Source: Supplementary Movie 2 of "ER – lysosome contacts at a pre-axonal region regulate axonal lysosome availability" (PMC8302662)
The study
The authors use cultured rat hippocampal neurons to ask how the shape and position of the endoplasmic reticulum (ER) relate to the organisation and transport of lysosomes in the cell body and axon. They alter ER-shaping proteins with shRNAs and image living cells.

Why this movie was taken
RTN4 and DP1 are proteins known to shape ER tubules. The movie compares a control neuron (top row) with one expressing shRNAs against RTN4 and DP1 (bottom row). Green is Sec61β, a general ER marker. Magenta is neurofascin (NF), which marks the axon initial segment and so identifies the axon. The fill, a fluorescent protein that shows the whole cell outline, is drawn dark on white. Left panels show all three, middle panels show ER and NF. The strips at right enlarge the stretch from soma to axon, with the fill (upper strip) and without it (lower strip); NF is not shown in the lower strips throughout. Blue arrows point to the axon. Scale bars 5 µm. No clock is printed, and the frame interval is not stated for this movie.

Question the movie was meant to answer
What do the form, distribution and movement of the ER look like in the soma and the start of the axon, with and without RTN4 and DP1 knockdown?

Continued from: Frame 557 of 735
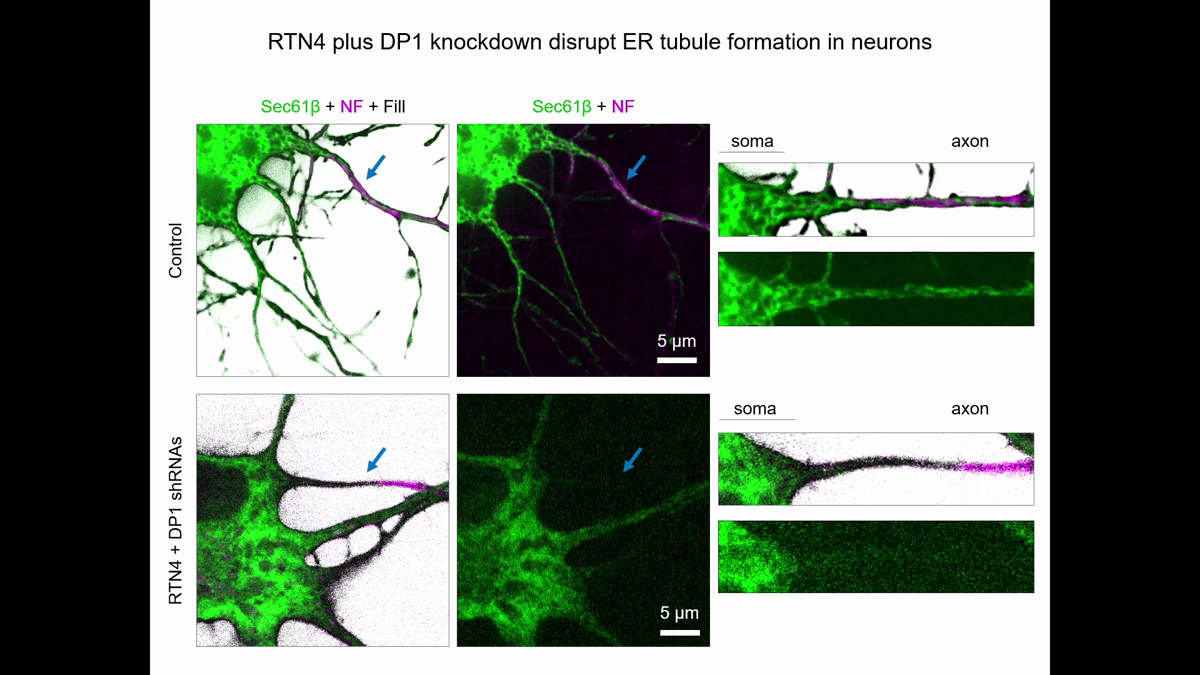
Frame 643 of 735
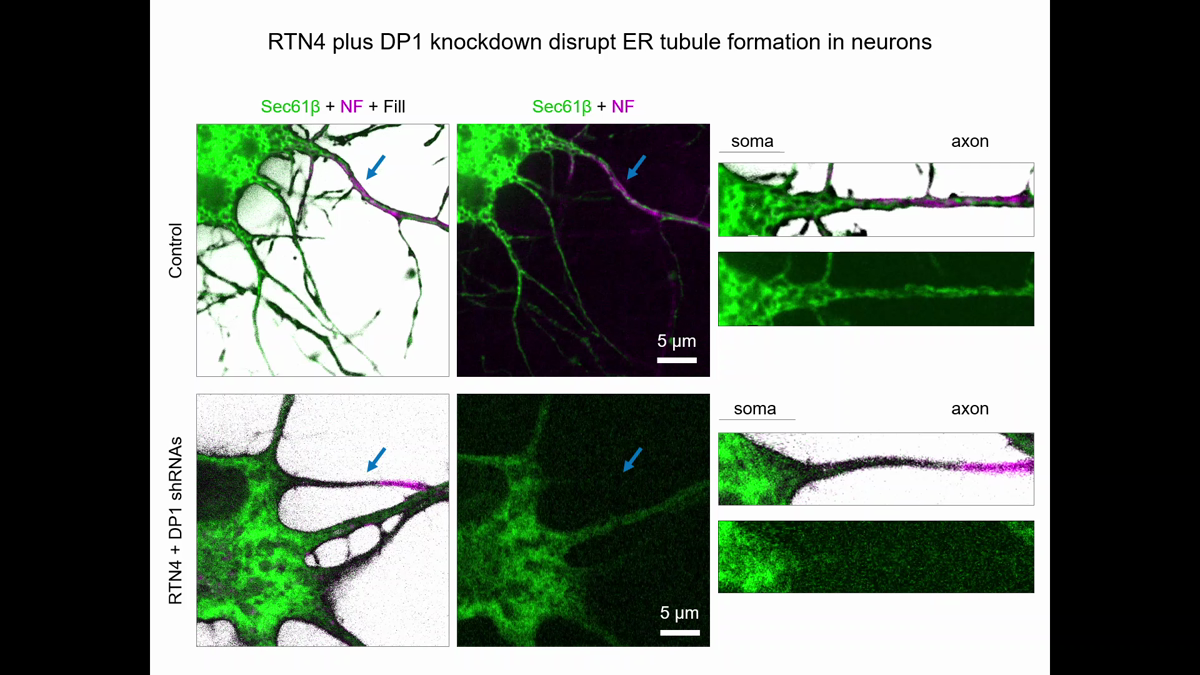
The knockdown neuron still keeps its axon without an ER path to the initial segment, and nothing in this stretch suggests recovery. The faint Sec61β stub beside the soma persists, but no strand reaches outward from it. The thick dendrite and the process leaving the soma just beside the axon, although dimmer, both remain continuously detectable. They act as an internal reference: ER can still be seen in neighbouring processes, so bleaching alone does not explain the empty axon, although a single thin tubule in such a narrow shaft could now fall below detection.

In the soma, the ER-rich bands keep changing outline modestly around the ER-poor gaps, while the overall fields hold their place. Single frames make some gaps look smaller and less distinct, but relative to the dimming signal they stand out as clearly as before. Membrane thus continues to move around organelles with no sign of a progressive shift toward sheets. The defect looks like a stable difference in where ER can extend or persist, with its mechanism unresolved.

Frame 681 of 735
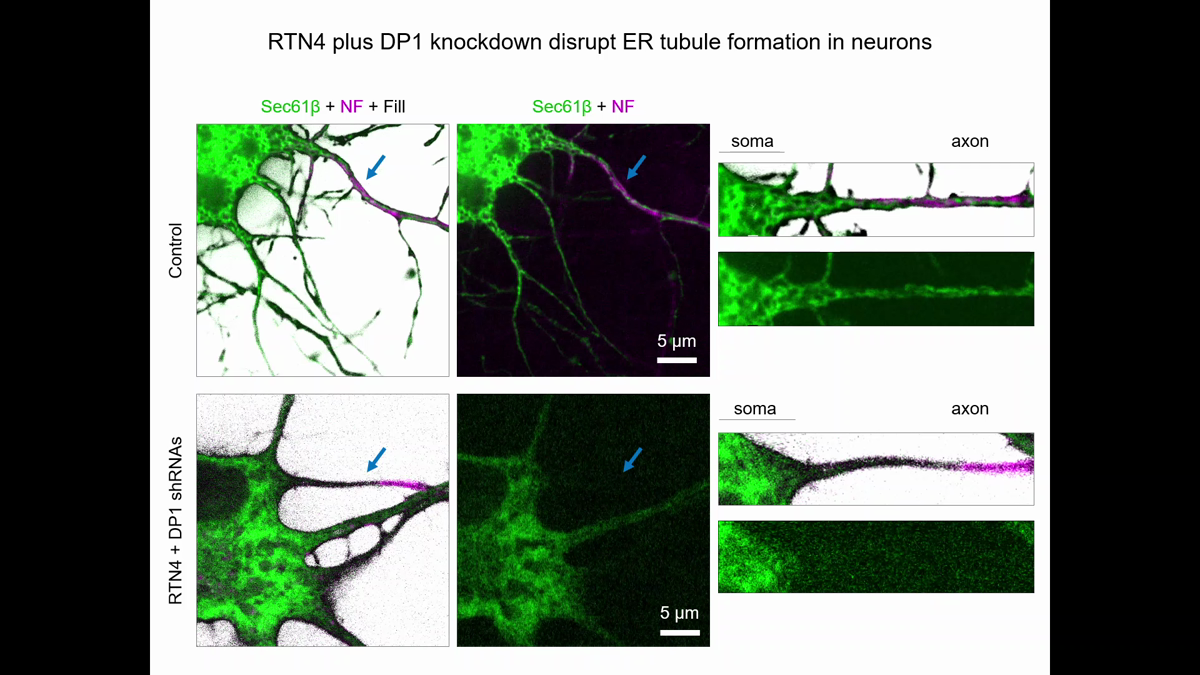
The knockdown neuron keeps remodelling its somatic ER without extending a path into the axon. Several ER-poor gaps remain distinct between Sec61β-rich bands, including small ones where the soma narrows toward the axon base and the thin process beside it. The bands around them shift only modestly while the broad fields hold their place, as if membrane were rearranging around organelles.

Next to the soma, the faint axonal stub weakens further, while the dendrite's signal holds steady, so this last remnant may be withdrawing too; at such low signal the change is tentative. Beyond it, Sec61β is close to the noise level, with no strand that persists or advances. The thick dendrite still carries continuous signal, so the contrast between processes holds. Narrow-looking bands in the soma hint that some fine ER structure survives the knockdown, though the resolution cannot show whether they are tubules. If they are, the axon may require longer or more stable ones than this cell can maintain.

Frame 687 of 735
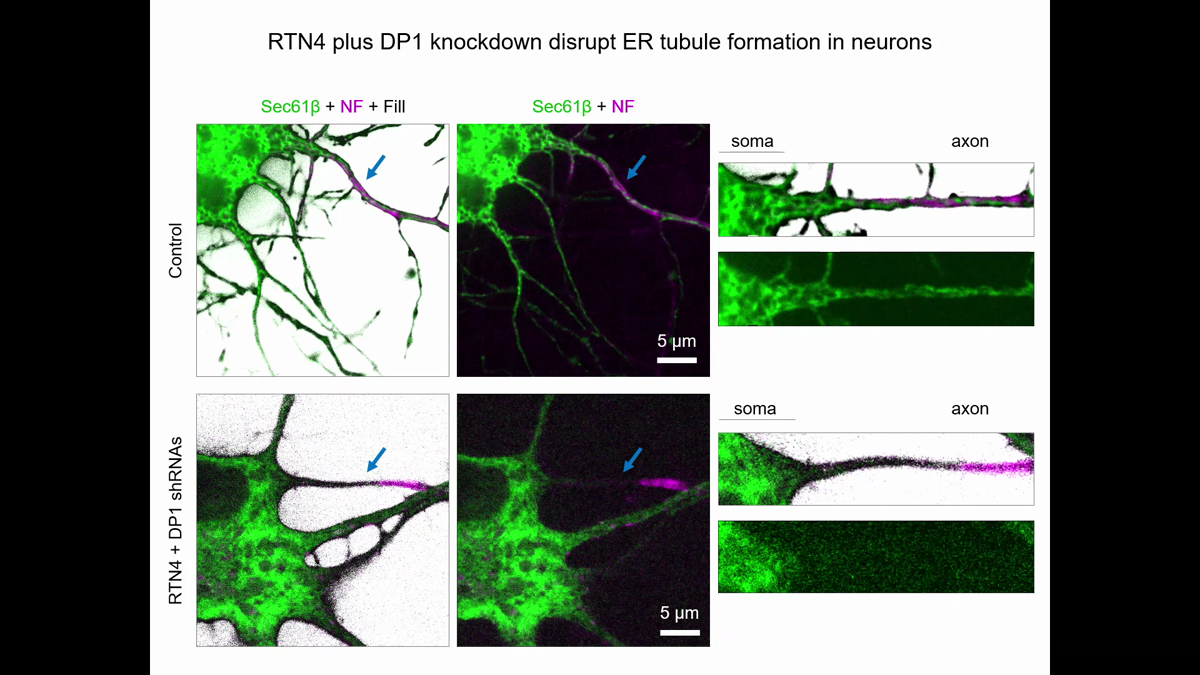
The knockdown neuron shows no new ER behaviour: its ER–neurofascin view has jumped back to its early still, as the control's did. Sec61β brightens at once across soma, dendrite and other processes, and neurofascin reappears, with no membrane seen spreading from anywhere, so this is not ER recovery. The enlarged ER strip stays on the last, dim live image.

Having the early and final states side by side is a useful check. In the brighter early image the dendrite beside the axon carries strong, continuous Sec61β, while the axon shows only a faint trace that runs part of the way and no clear strand reaching the neurofascin-rich segment; in the final strip most of even that trace is gone. ER was therefore already scarce in the axon at the start, and part of the remainder was then lost faster than bleaching dimmed the dendrite. The narrow shaft probably needs tubules that RTN4 and DP1 help stabilise. The control's continuous axonal strands stand beside this gap as a comparison of one cell each, and how the depletion first arose remains unresolved.

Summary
Neuronal ER is one continuous membrane system, and narrow processes depend on its thin tubules, which RTN4 and DP1 are known to stabilise. Times are frame numbers, because no clock or interval is given.

In the control neuron (live from frame 57 to 355), Sec61β-marked ER ran from a somatic network through a mesh at the axon base, then as fine strands through the neurofascin-marked segment. Loops changed outline and strands parted and rejoined, without lasting gaps or clear net growth.

In the knockdown neuron (live from about frame 383 to 681), ER stayed in the soma and thicker processes. Somatic gaps and bands reshaped modestly. At first a thin tongue of ER ran about 8 µm into the axon, some two-thirds of the way to the initial segment; from about frame 415 its outer part fell to about half while the dendrite kept over nine-tenths of its signal, leaving a short, weakening stub. Both cells also dimmed across compartments, probably by photobleaching. The jumps at frames 361 and 687 returned each overview to its early still, while the enlarged strips stayed on the last live image, so they are not ER recovery.

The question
The movie answers this partly. For form and distribution, the contrast is clear: control ER is tubular and continuous from soma through initial segment (frames 1, 195), whereas knockdown ER fills the soma in broad, poorly resolved fields and leaves the axon nearly empty (frame 1, before bleaching; frame 557, live). For movement, control strands rearrange locally, knockdown somatic ER still shifts, and the knockdown axon loses ER from its outer part first (frames 385–500), which fits partial retraction or breakdown of a thin tubule. Noise, dimming and the unstated interval prevent a comparison of speeds. A sheet shift is not proven here, though it is reported after this knockdown (PMC11338522), and very thin axonal tubules could be missed. With one cell per condition, the movie cannot show how the depletion first arose.

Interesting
First, the knockdown dendrite keeps ER while the axon has little and loses more (frames 1, 385–557). Narrow calibre, or axon-specific microtubules and transport, may create the extra need for tubule shapers; sheets, normally absent from axons (PMC11338522), may fill the dendrite instead. I am fairly sure of the contrast, unsure of the cause. Test: compare axons and dendrites of matched diameter, and rescue with shRNA-resistant RTN4 or DP1.

Second, the axonal remnant shrinks from its outer end, before reaching the neurofascin-rich segment, which is still marked (frame 1). The segment therefore may not be the barrier; unstable tubules may retract before they arrive. My confidence is moderate, from one faint strand in one cell, and local focus could contribute. Test: image brighter ER markers in volume over many cells, scoring tubule extension and retraction, with ankyrin G stained afterwards.

Third, control axonal strands part and rejoin while the bright neck of the mesh and the entries into side processes stay put (frames 57–355). Stable junctions or membrane contacts could anchor mobile tubules. My confidence is moderate, since focus shifts contribute. Test: super-resolution imaging with microtubule and contact-site markers, then acute microtubule depolymerisation.

